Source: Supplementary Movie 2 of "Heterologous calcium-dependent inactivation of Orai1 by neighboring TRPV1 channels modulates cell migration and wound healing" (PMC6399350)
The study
The authors ask whether calcium entering through other plasma membrane channels (TRPV1 or the purinergic receptor P2X4) can reach and affect the store-operated calcium channel Orai1, mostly in transfected HEK293 cells.

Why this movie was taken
It looks at the question at the level of small particles in the membrane of living cells. Cells co-express Orai1-GCaMP3 (green; a calcium indicator fused to Orai1, brighter when calcium rises close to it) and TRPV1-CFP (blue; marks where TRPV1 is, not calcium). Capsaicin, which opens TRPV1, is added during the movie; a 'Capsaicin' label appears on screen. Single panel. Images are super-resolution (SRRF) reconstructions from TIRF microscopy, which sees only about the 100 nm nearest the coverslip. According to the authors each particle may be a single channel. A bar at the bottom shows time from 0 to 150 s; printed scale bar 60 nm. A companion movie uses P2X4-CFP and its agonist CTP.

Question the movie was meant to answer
Does the Orai1-GCaMP3 fluorescence of individual particles change when capsaicin is applied, and if so how, and how are the green and blue particles arranged and moving?

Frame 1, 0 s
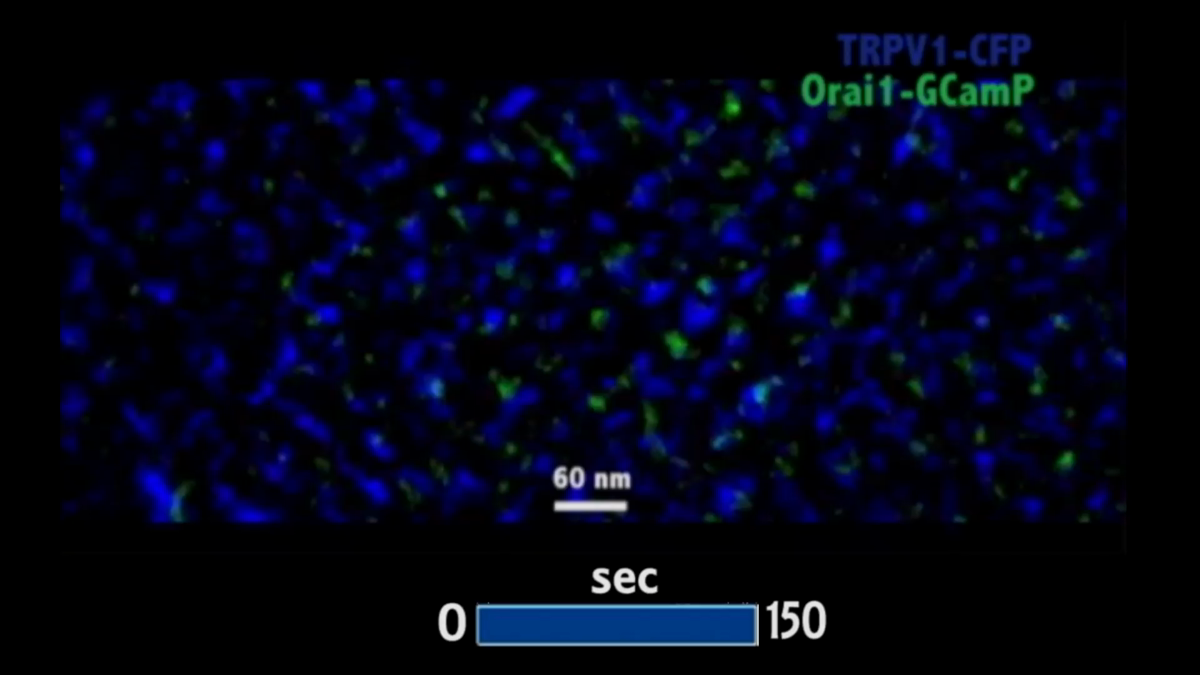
The basal plasma membrane of a living cell, probably a transfected HEK293, carries two calcium-permeable channels here. Orai1 is a highly calcium-selective channel that normally stays shut until the endoplasmic reticulum loses calcium and STIM1 reaches across to open it. TRPV1 is a non-selective cation channel gated by heat, acid or capsaicin, independently of the stores. Calcium entering through an open channel is concentrated near the pore and falls off steeply over tens of nanometres as it diffuses and is buffered, so GCaMP3 fused to Orai1 can test whether TRPV1's calcium reaches Orai1.

No capsaicin is indicated yet, so this is the baseline. Orai1-GCaMP3 appears as roughly a hundred mostly modest particles, about two for every three TRPV1-CFP spots, and fewest along one flank of the field. Brighter ones may reflect local calcium or simply more sensor, and Orai1 with calcium-free sensor may be too faint to see. TRPV1-CFP forms denser spots and short patches throughout the membrane. Most Orai1 signals lie beside or between TRPV1 patches. About one in five overlaps TRPV1, more than random placement would give, though spill of CFP light into the sensor's channel could add overlaps. The particles' small size fits the authors' single-channel reading, but SRRF processing shapes apparent size and spacing, so neither channel number nor contact is established.

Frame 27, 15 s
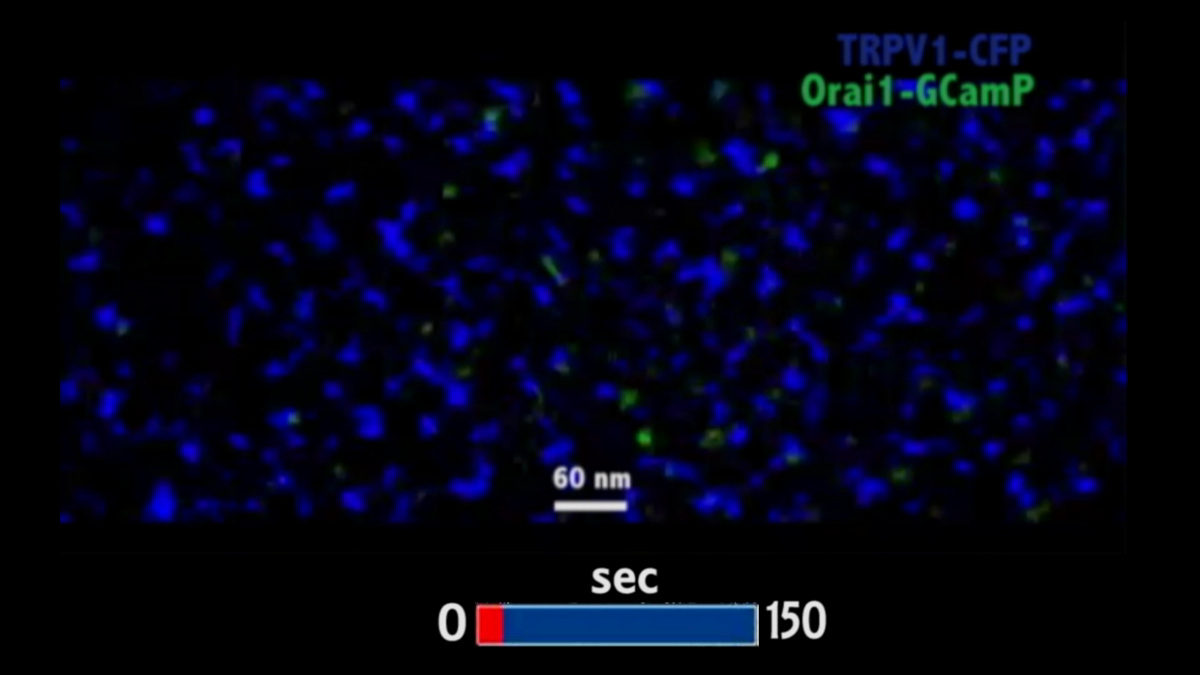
The cell is still unstimulated, with no capsaicin indicated, yet its Orai1-GCaMP3 signal drifts down: particles become progressively fewer and dimmer, and by 15 s about a third of the starting number remains, with half the total signal. Calcium near Orai1 may be settling after a slightly raised start, but sensor bleaching under TIRF illumination would look the same. TRPV1-CFP stays dense and loses only about 5% of its signal, which argues against a general loss of focus or of membrane from the TIRF layer. Capsaicin's effect should therefore be judged against this falling baseline.

Both channels change arrangement within a few seconds, and most particles cannot be followed from one view to the next. If the scale bar is right, the field is under a micrometre wide. TRPV1 tracked in HEK293 cells moves at about 0.01 to 0.3 square micrometres per second [PMC8395219], enough for all but the slowest channels to cross much of this field in seconds, so exchange of channels is plausible. Fluctuations in the SRRF reconstruction could also contribute. The remaining Orai1 signals still lie mostly beside TRPV1 patches, suggesting passing proximity rather than fixed pairs.

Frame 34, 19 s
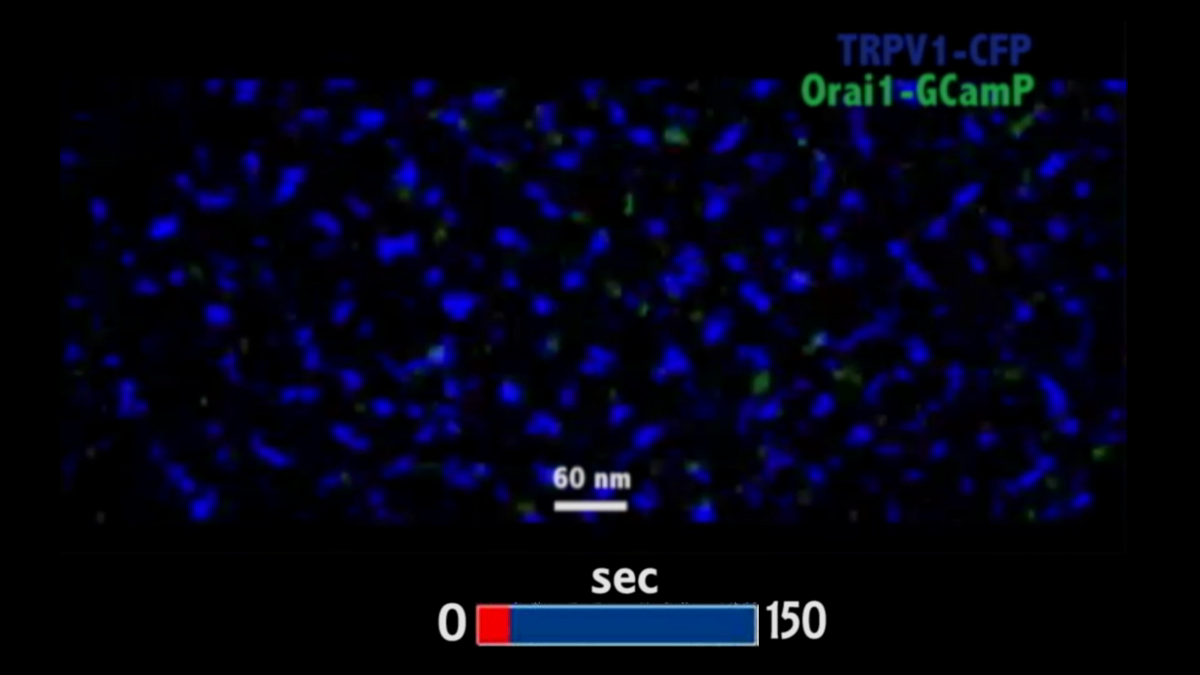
The cell is still at rest, with no capsaicin indicated, and nothing suggests calcium is rising near Orai1. The few brighter Orai1-GCaMP3 particles present at 15 s are gone within about two seconds, and those visible at 19 s are mostly faint, so the lower baseline persists. Closed TRPV1 and largely inactive Orai1 would give this picture, although earlier bleaching of the sensor remains possible. TRPV1-CFP stays dense and bright.

A few Orai1 signals overlap TRPV1 and others lie beside it, yet they are no brighter as a group, as expected if TRPV1 is shut: proximity alone does not light the sensor.

Both channels' patterns hold still briefly, then are replaced all at once. Freely diffusing channels would not pause and jump together, so these steps probably reflect successive SRRF reconstructions. Lateral exchange may occur between them, but the earlier turnover cannot be read as diffusion speed or as evidence for how long channels stay paired.

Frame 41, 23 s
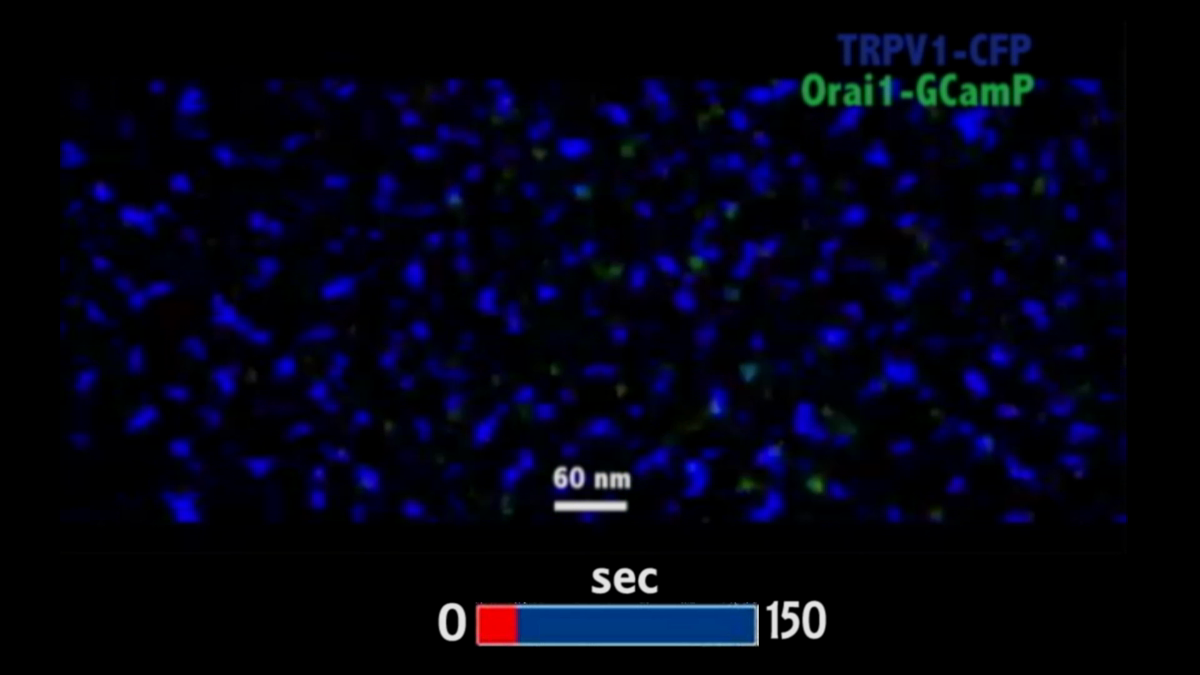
The resting membrane shows no clear change, and no capsaicin is indicated yet. Orai1-GCaMP3 remains a scatter of faint particles, about as many and as dim at 23 s as at 19 s, so there is still no sign of calcium building up around Orai1. The earlier decline has at least paused, at roughly two fifths of the starting signal. That would fit calcium near Orai1 having settled at its resting level, but four seconds is too short to call the baseline stable or to exclude slow bleaching of the sensor.

TRPV1-CFP is still dense and bright, and both channels' patterns are replaced twice in this interval, again as whole-field steps. A few Orai1 signals overlap TRPV1 or sit at the edge of its patches in each view, but none can be followed into the next and they do not brighten as a group. The overlaps are somewhat more frequent than random placement would give, which could mean loose association or CFP light spilling into the sensor's channel; they do not require stable pairing.

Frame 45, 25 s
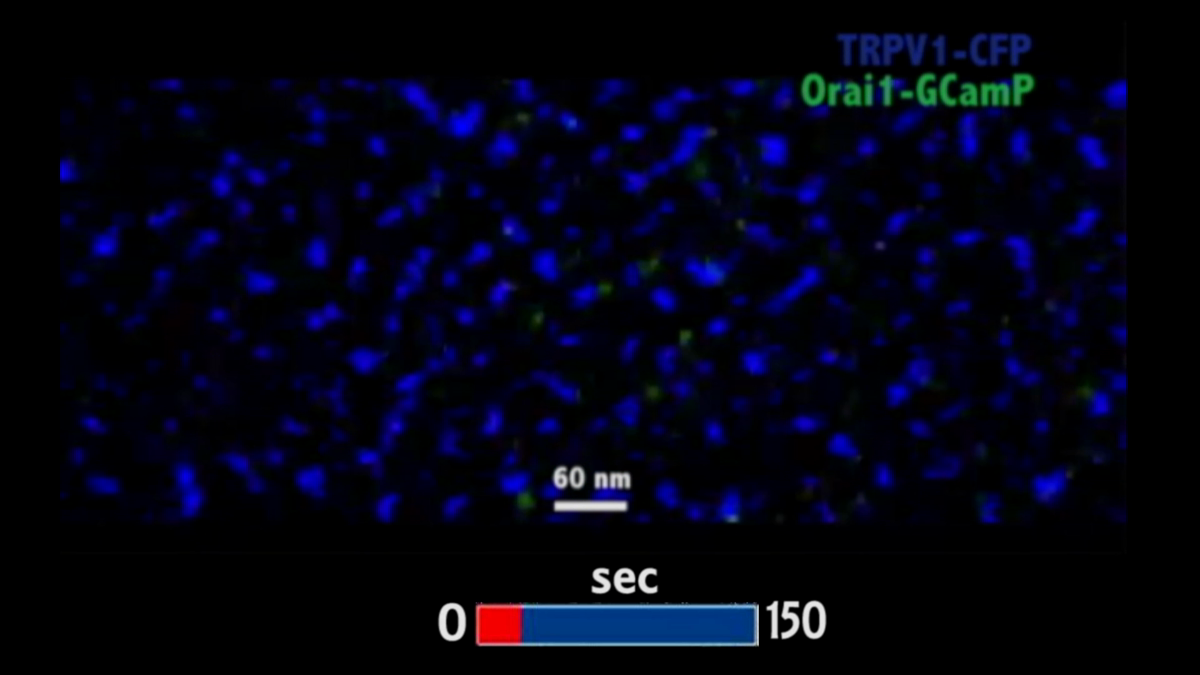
The resting membrane's Orai1-GCaMP3 signal falls again, and no capsaicin is indicated yet. At 25 s the visible particles are clearly fewer than at 23 s, about half as many, and the total signal is a fifth lower. The pause seen just before was therefore not a settled baseline. Continued sensor bleaching is the simplest reading, although calcium still settling would also fit. GCaMP3 measured elsewhere binds calcium half-maximally at several hundred nanomolar, well above the roughly 100 nM typical of resting cytosol, so most sensor on Orai1 is probably calcium-free and dim. That leaves ample room for a rise if TRPV1's calcium reaches it.

TRPV1-CFP remains dense, and both channels' patterns hold until about 24 s and are then replaced together, the same whole-field step as before. In the new view, Orai1 signals again lie mostly beside TRPV1 patches with a few overlapping, and the overlapping ones are not consistently brighter. Proximity to unstimulated TRPV1 still has no visible effect on calcium at Orai1.

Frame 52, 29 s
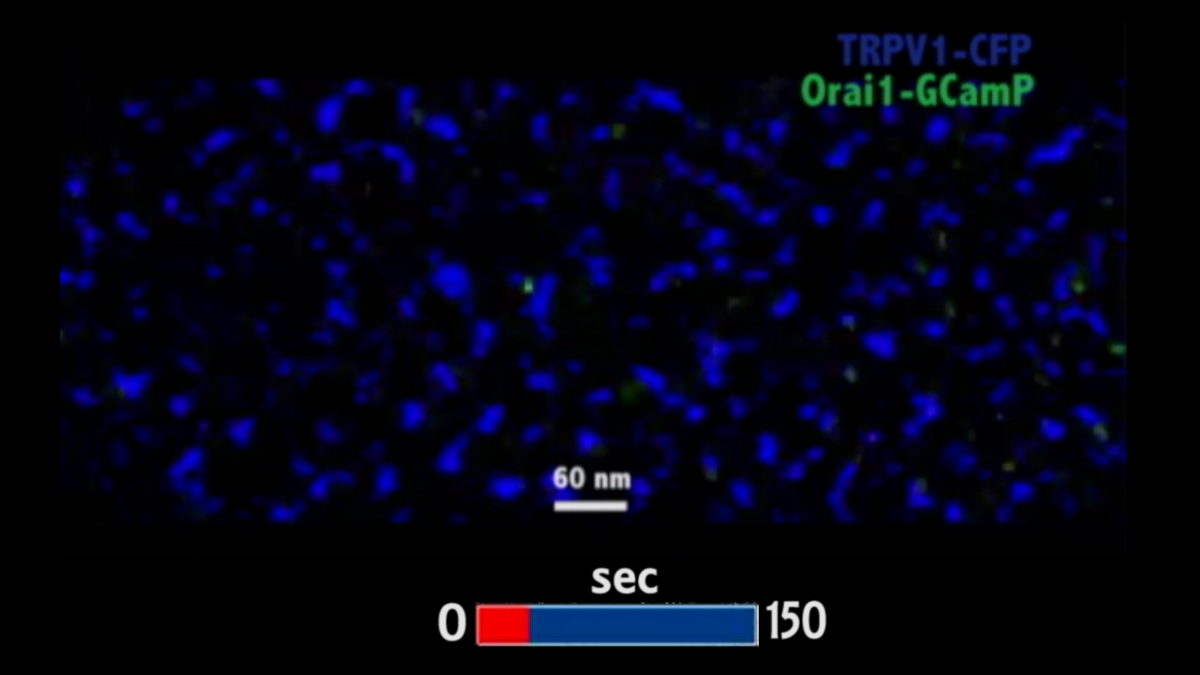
The membrane is still at rest, with no capsaicin indicated, and Orai1-GCaMP3 stays at its low baseline with no general rise in calcium near Orai1. One Orai1 particle, close beside a TRPV1 patch, stands out at 29 s. It appears only in the newest view, while most other Orai1 signals next to TRPV1 remain faint, so it is no evidence that calcium is passing between the channels. It could be a brief local calcium rise, a particle carrying more sensor, or reconstruction noise.

TRPV1-CFP stays dense, and both channels' patterns are replaced together twice, holding for roughly two seconds in between. SRRF generally builds each image from many raw frames. If each view here pools that much time, single channel openings, which usually last milliseconds, would be averaged out, and only sustained or repeated calcium entry would clearly brighten Orai1.

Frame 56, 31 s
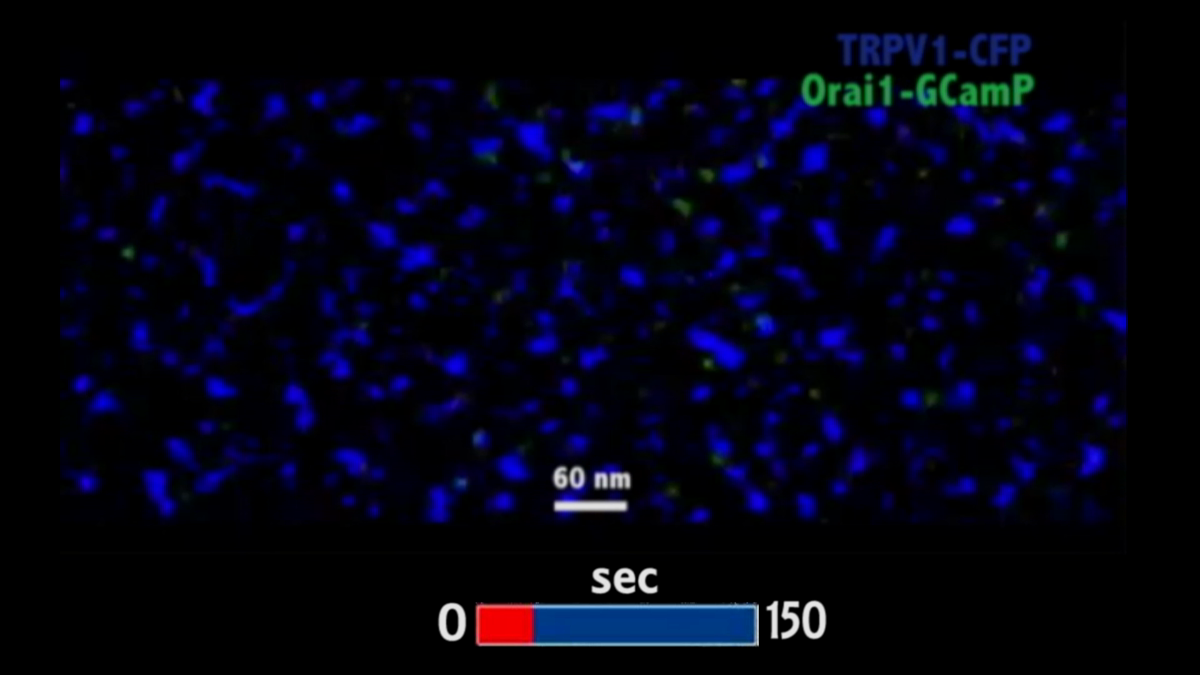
The membrane is still at rest, with no capsaicin indicated, and calcium near Orai1 shows no sustained rise. The Orai1 particle that stood out beside a TRPV1 patch at 29 s is still there at 30 s, but that is the same view held over. By 31 s the view has been replaced and no comparably bright particle lies there. A single-view flash like this could be a brief calcium rise or reconstruction noise, but it gives no sign of lasting calcium transfer from TRPV1.

Faint Orai1-GCaMP3 particles are perhaps slightly more numerous at 31 s, a difference within the variation between earlier views. They lie beside TRPV1 patches, between them and, in a few cases, over them. If unstimulated TRPV1 were leaking enough calcium to reach Orai1, the signals nearest its patches should be consistently brighter, and they are not. TRPV1-CFP remains dense, so many channels are in place for capsaicin to open.

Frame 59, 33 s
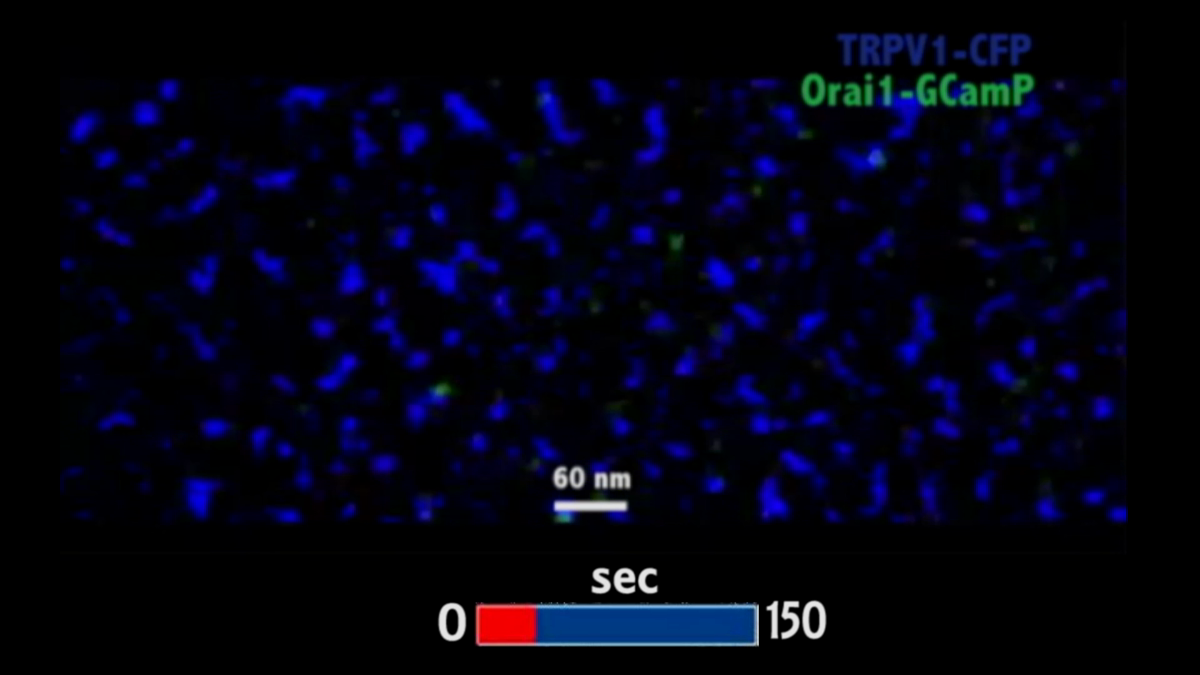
The membrane is still at rest, with no capsaicin indicated, and calcium near Orai1 remains low. The slightly higher count of faint Orai1-GCaMP3 particles at 31 s did not last: the same view holds to 32 s, and its replacement at 33 s shows somewhat fewer. That supports reading the earlier difference as ordinary baseline variation rather than the start of calcium entry.

A few Orai1 particles stand out at 33 s. One touches the edge of a TRPV1 patch and another overlaps one, but a third lies in a gap with no bright TRPV1 right beside it. Brighter signals therefore do not require adjacent TRPV1, and probably reflect differences in sensor content, brief calcium fluctuations or reconstruction noise. TRPV1-CFP stays dense, so the channels remain in place but show no sign of delivering calcium to Orai1. A capsaicin effect would have to exceed this scatter and persist across several views.

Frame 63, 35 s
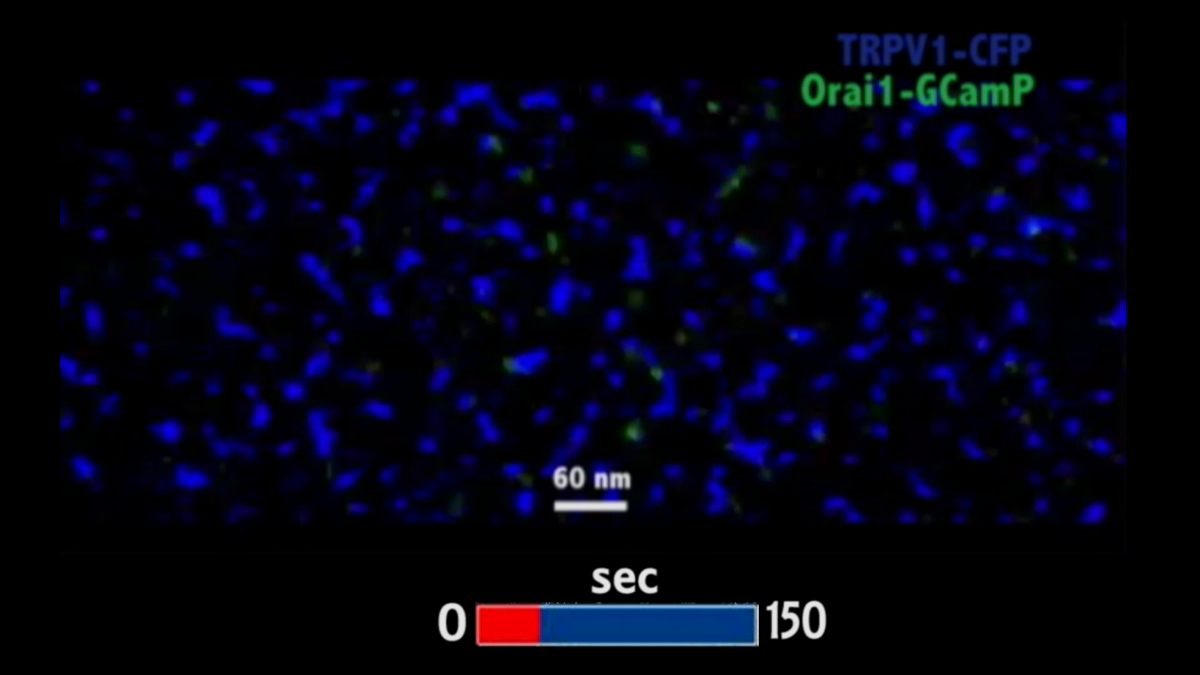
More Orai1-GCaMP3 particles are visible in the membrane at 35 s than in any view since about 23 s, and several are brighter, although no capsaicin is indicated yet. The previous pattern holds through 34 s and is then replaced in one step, so this rise rests on a single new view. It could be a small increase in calcium near Orai1, but ordinary variation between reconstructions remains possible until later views repeat it.

The pattern does not single out TRPV1 as the source. Some of the brighter Orai1 signals touch the ends of TRPV1 patches and a few overlap them, but others lie in gaps between patches. Calcium spreading from a few open TRPV1 channels should favour the nearest Orai1, whereas a mild rise across the cytosol would light both groups. TRPV1-CFP is about as dense as before, which argues against a general change in focus.

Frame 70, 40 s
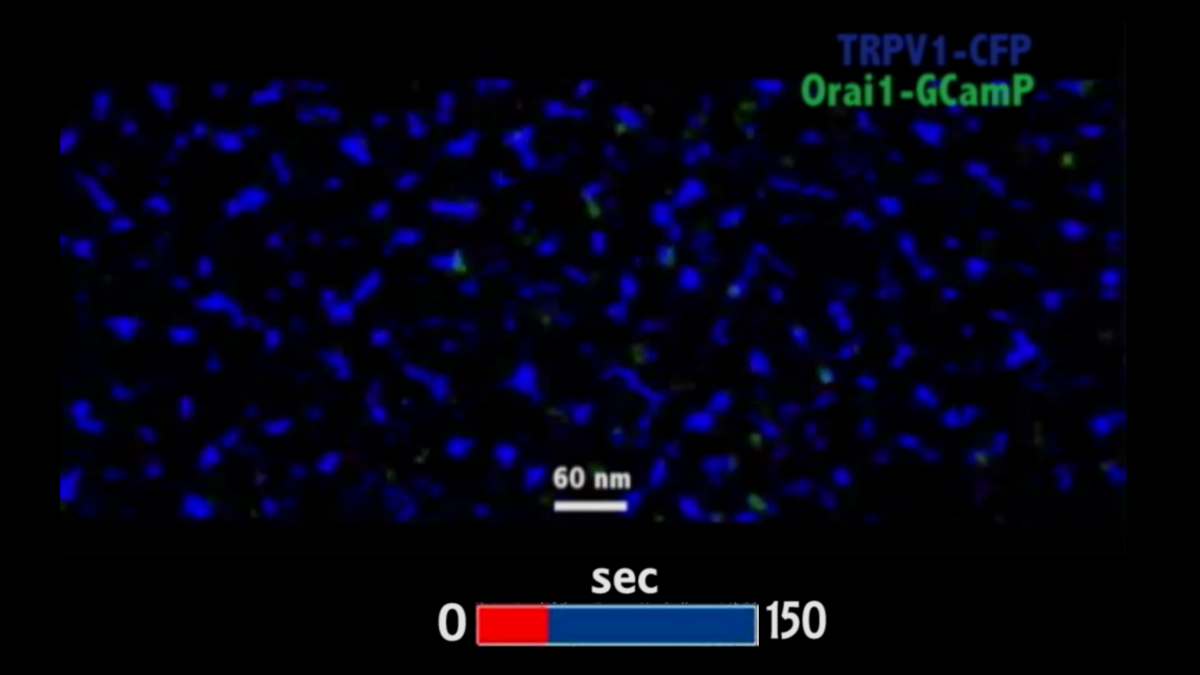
The membrane is still at rest, with no capsaicin indicated, and the apparent rise near Orai1 at 35 s did not last. That view gives way at about 37 s to one with fewer Orai1-GCaMP3 particles, so the 35 s increase was probably baseline variation or a brief fluctuation rather than the start of sustained calcium entry.

At 40 s a handful of Orai1 particles stand out again. Several touch or overlap TRPV1-CFP, but one of the clearest sits in a gap with no bright TRPV1 right beside it, and most TRPV1 patches have no visible Orai1 signal next to them. If TRPV1 were passing calcium to Orai1 now, the overlapping Orai1 should be brighter, and it is not. Overlap here exceeds what random placement would give, as it has more mildly since the start, so chance alone may not explain it. Loose association or CFP light spilling into the sensor's channel could, and occasional spontaneous openings of TRPV1 cannot be excluded.

